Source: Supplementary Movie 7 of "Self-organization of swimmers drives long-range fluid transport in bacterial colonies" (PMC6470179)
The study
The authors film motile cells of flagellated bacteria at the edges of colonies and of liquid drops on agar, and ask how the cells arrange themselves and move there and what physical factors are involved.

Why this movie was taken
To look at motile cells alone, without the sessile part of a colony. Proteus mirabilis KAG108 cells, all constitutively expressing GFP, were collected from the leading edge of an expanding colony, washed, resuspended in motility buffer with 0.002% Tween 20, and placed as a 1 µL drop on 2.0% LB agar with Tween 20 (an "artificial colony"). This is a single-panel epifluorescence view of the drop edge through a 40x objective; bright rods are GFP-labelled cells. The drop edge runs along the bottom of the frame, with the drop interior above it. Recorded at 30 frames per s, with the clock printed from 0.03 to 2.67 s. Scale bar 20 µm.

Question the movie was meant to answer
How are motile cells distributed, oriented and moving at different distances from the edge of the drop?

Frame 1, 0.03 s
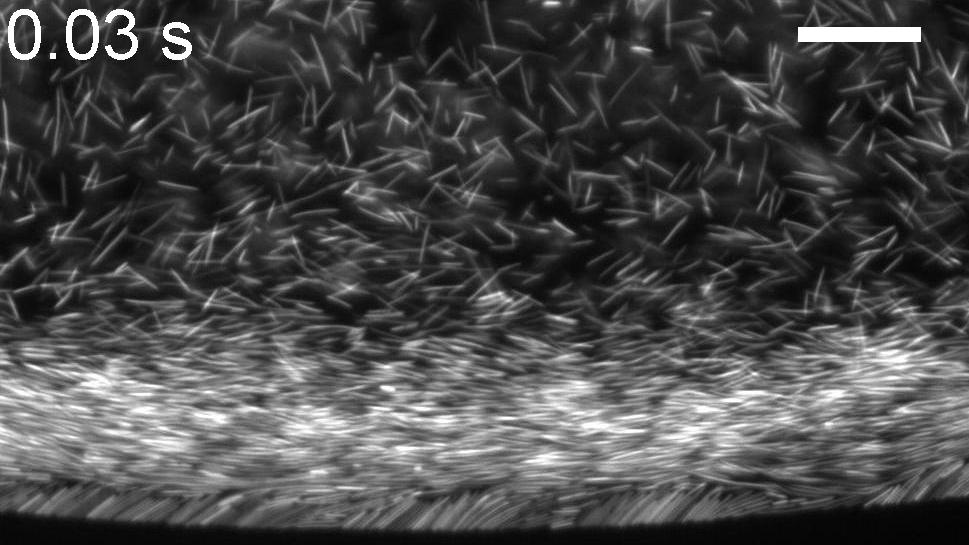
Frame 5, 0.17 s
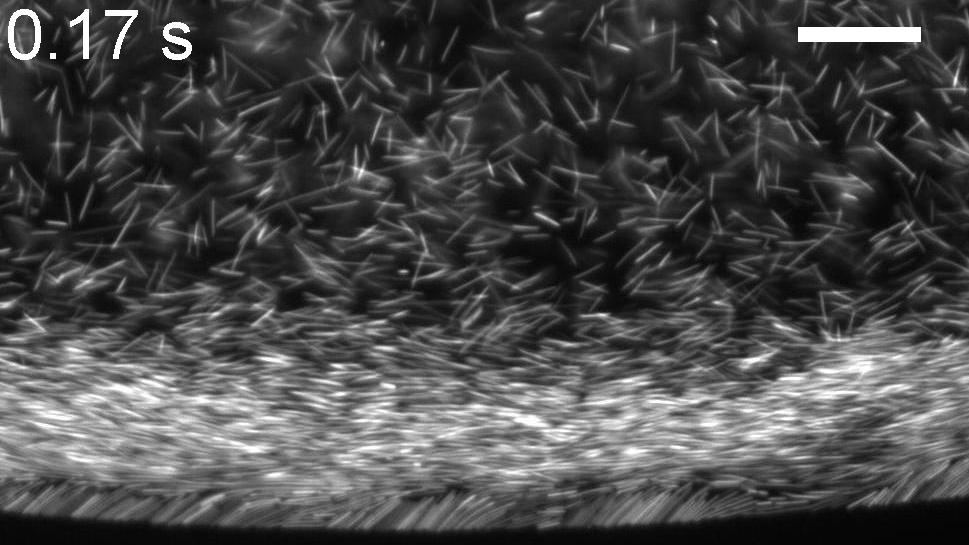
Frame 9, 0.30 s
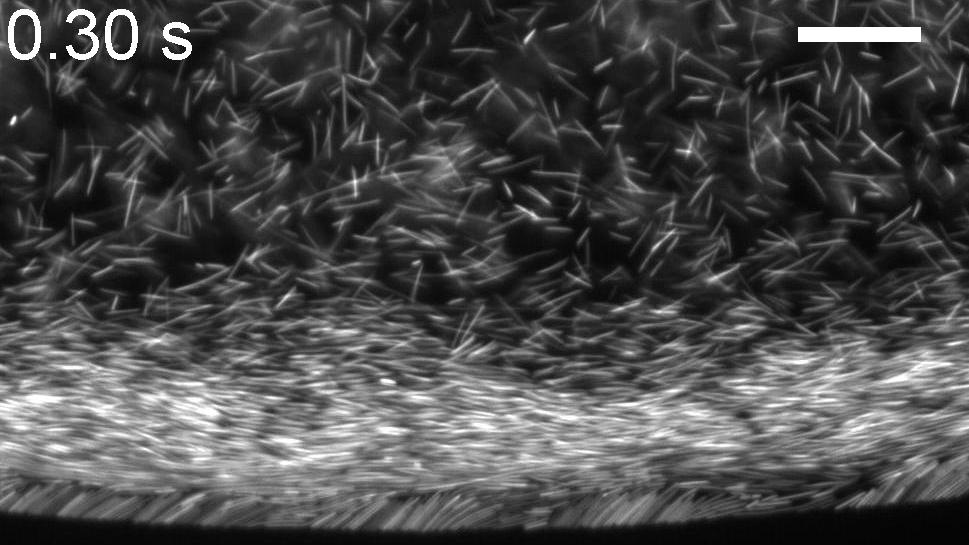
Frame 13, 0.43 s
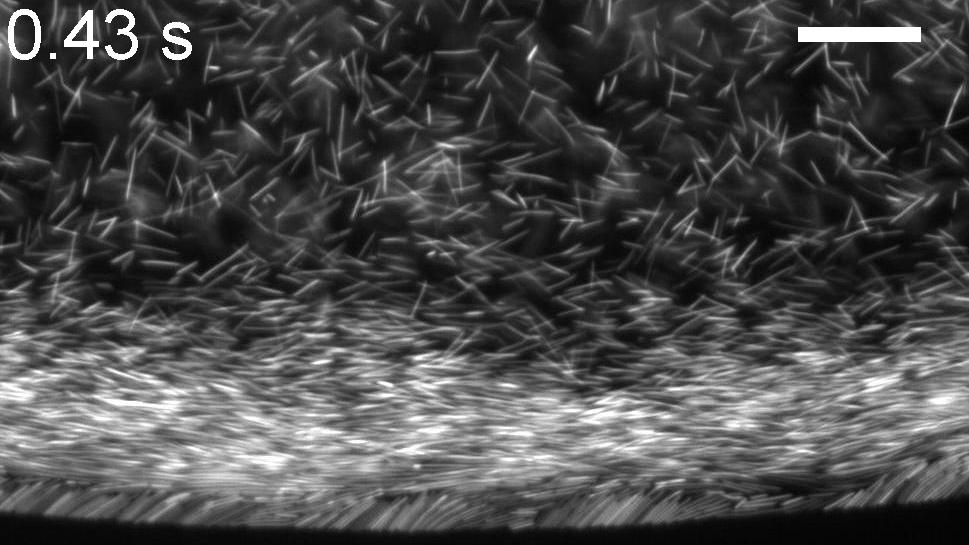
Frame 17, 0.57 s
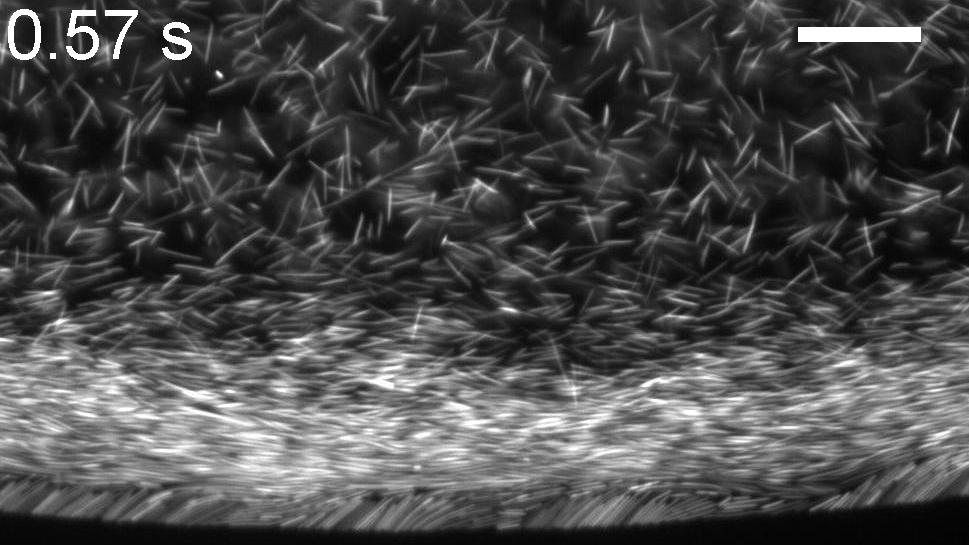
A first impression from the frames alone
A one-way clockwise rim lies against a two-way belt with a counterclockwise bias. Slanted rim cells all slide clockwise as displayed at about 14-18 µm/s. Belt cells within a few micrometres of them run both ways at about 60-90 µm/s, with the counterclockwise stream somewhat faster. A mirror-symmetric crowd in a wedge should pick no handedness, so the opposite biases in adjacent layers suggest chirality sorts cells, for example by which surface they swim along (inference). E. coli is known to circle oppositely at solid and air-liquid surfaces. Overlap prevents counting the two streams, so net cell or fluid transport in the belt is not established.

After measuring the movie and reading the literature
Clockwise rim, two-way belt with counterclockwise bias
In one drop, bacteria packed at the very edge all slide clockwise while cells just inside run both ways, the counterclockwise ones faster in the inner part of that belt; this is the source paper's own main result, and its proposed cause, a current driven by the rim cells, is untested in this movie.

What cannot be settled comes first: this movie has no tracers, no sparse labels and one focal plane, so the cause of the belt's bias is untested in it. The one internal test I could make, whether the bias is stronger beside a brighter rim, found no relation in 14 of 14 comparisons. It is a weak test, since the rim is nearly full.

What is seen is this. Cells in the outer few micrometres lean on the edge and slide clockwise at about 16 µm/s, in 110 of 110 patches. Just inside, cells lie along the edge and run both ways at once at 45-77 µm/s. These two streams vanish when frames are shuffled, and synthetic streams of similar speed are recovered correctly. The counterclockwise stream is faster between 18 and 30 µm from the edge: 27 of 32, 29 of 31 and 19 of 21 blocks in three successive bands, by 6-9 µm/s. Nearer the rim, from 9 to 18 µm, only one of eight sign tests reaches significance. So the first reader was right about the rim and the two-way belt, but the bias is weakest in the outer half where it was placed. Which stream holds more cells is not measured, and streak counts at 18-26 µm favour clockwise.

A clockwise rim also appears in 4 of 5 other movies, and no coherent rim in the fifth, smooth-swimming B. subtilis. The belt streams could not be resolved in any of them.

All of this is the source paper's main result (PMC6470179), stated in its text and plotted for drops in Fig. 2. The paper also supplies the tests: most single cells turn clockwise at the edge (Fig. 3), tracers travel counterclockwise (Fig. 4), and stopping the rim with light lowers the inner bias from 1.19 to 1.04 (Fig. 5). These were made in colonies or diluted edges. They favour fluid pumped by the rim over the reader's sorting by surface, although opposite circling at solid and air surfaces is real in E. coli (PMC5822344). The excess here resembles tracer flow in another drop, which peaks at 7.4 µm/s near 22 µm, but stays higher beyond 25 µm.

Left over: belt speeds here are several times the paper's 10-12 µm/s. A different drop, one-second averaging or temperature may explain it; I cannot tell. The finding is real in outline, published and largely explained, so interest is low.

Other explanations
(1) Cells sorted by which surface they swim along (first reader). For: E. coli circle CW at solid and CCW at air-liquid surfaces (PMC5822344); my null rim-brightness test does not exclude it. Against: rim inactivation in a colony lowers the belt bias. Untested: depth, since this is one focal plane. As main cause of the belt bias 0.15. Handed contact with the edge is the paper's cause of rim direction.
(2) Imposed flow, such as evaporation, drives the rim. Against: the paper reports CW in all of more than 100 Proteus colonies, dishes had lids, and the two layers differ in sign. 0.02.
(3) Spontaneous vortex with random handedness. Against: CW in 5 of 5 movies with a coherent rim (this one plus four). 0.03.
(4) Other or mixed cause of the belt bias 0.05.
(5) Artefact: aliasing or mirror display. Against: synthetic and shuffle controls, agreement across lags. Rim and two streams 0.01; bias at 9-18 µm may be partly a pooling effect.

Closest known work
Nearest: PMC6470179, the source, opened. Same experiment, same rim direction, two-way belt and CCW bias, plus tracer and inactivation tests. Left as new: only the higher belt speeds in this clip and the depth profile of the speed difference. PMC5822344, opened: E. coli circle oppositely at solid and air-liquid surfaces; same handed swimming, no edge layers. PMC6881698, PMC4438609, PMC13078776: search openings only, not opened; swarm undercurrents, wall-slip control of circling, chiral swimming along channel walls.

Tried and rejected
Local rim brightness against local belt bias: no relation in 14 of 14 tests. Per-block counts weakened my first claim of a CCW excess from 9 µm; it now stands only at 18-30 µm. Bias at 7-9 µm: mixed with rim cells. Lag-3 fits in a check failed from a short search window and were redone in a check. Spectral energy shares: fast noise fills the high bins. Streak detection: few hits above shuffle, same two directions, but at 18-30 µm more CW than CCW or near-equal hits (177 against 141, 152 against 123, 139 against 95, 126 against 132), so it does not show more CCW cells there. Peak height as a cell count: intervals mostly include 1. Thresholded rod length (about 4 µm, n = 41; paper 8.6): filter favours short rods, so the scale was not independently checked. Movie 6 belt: 10 clock frames per s, unresolvable. Single belt cells by eye: too dense.

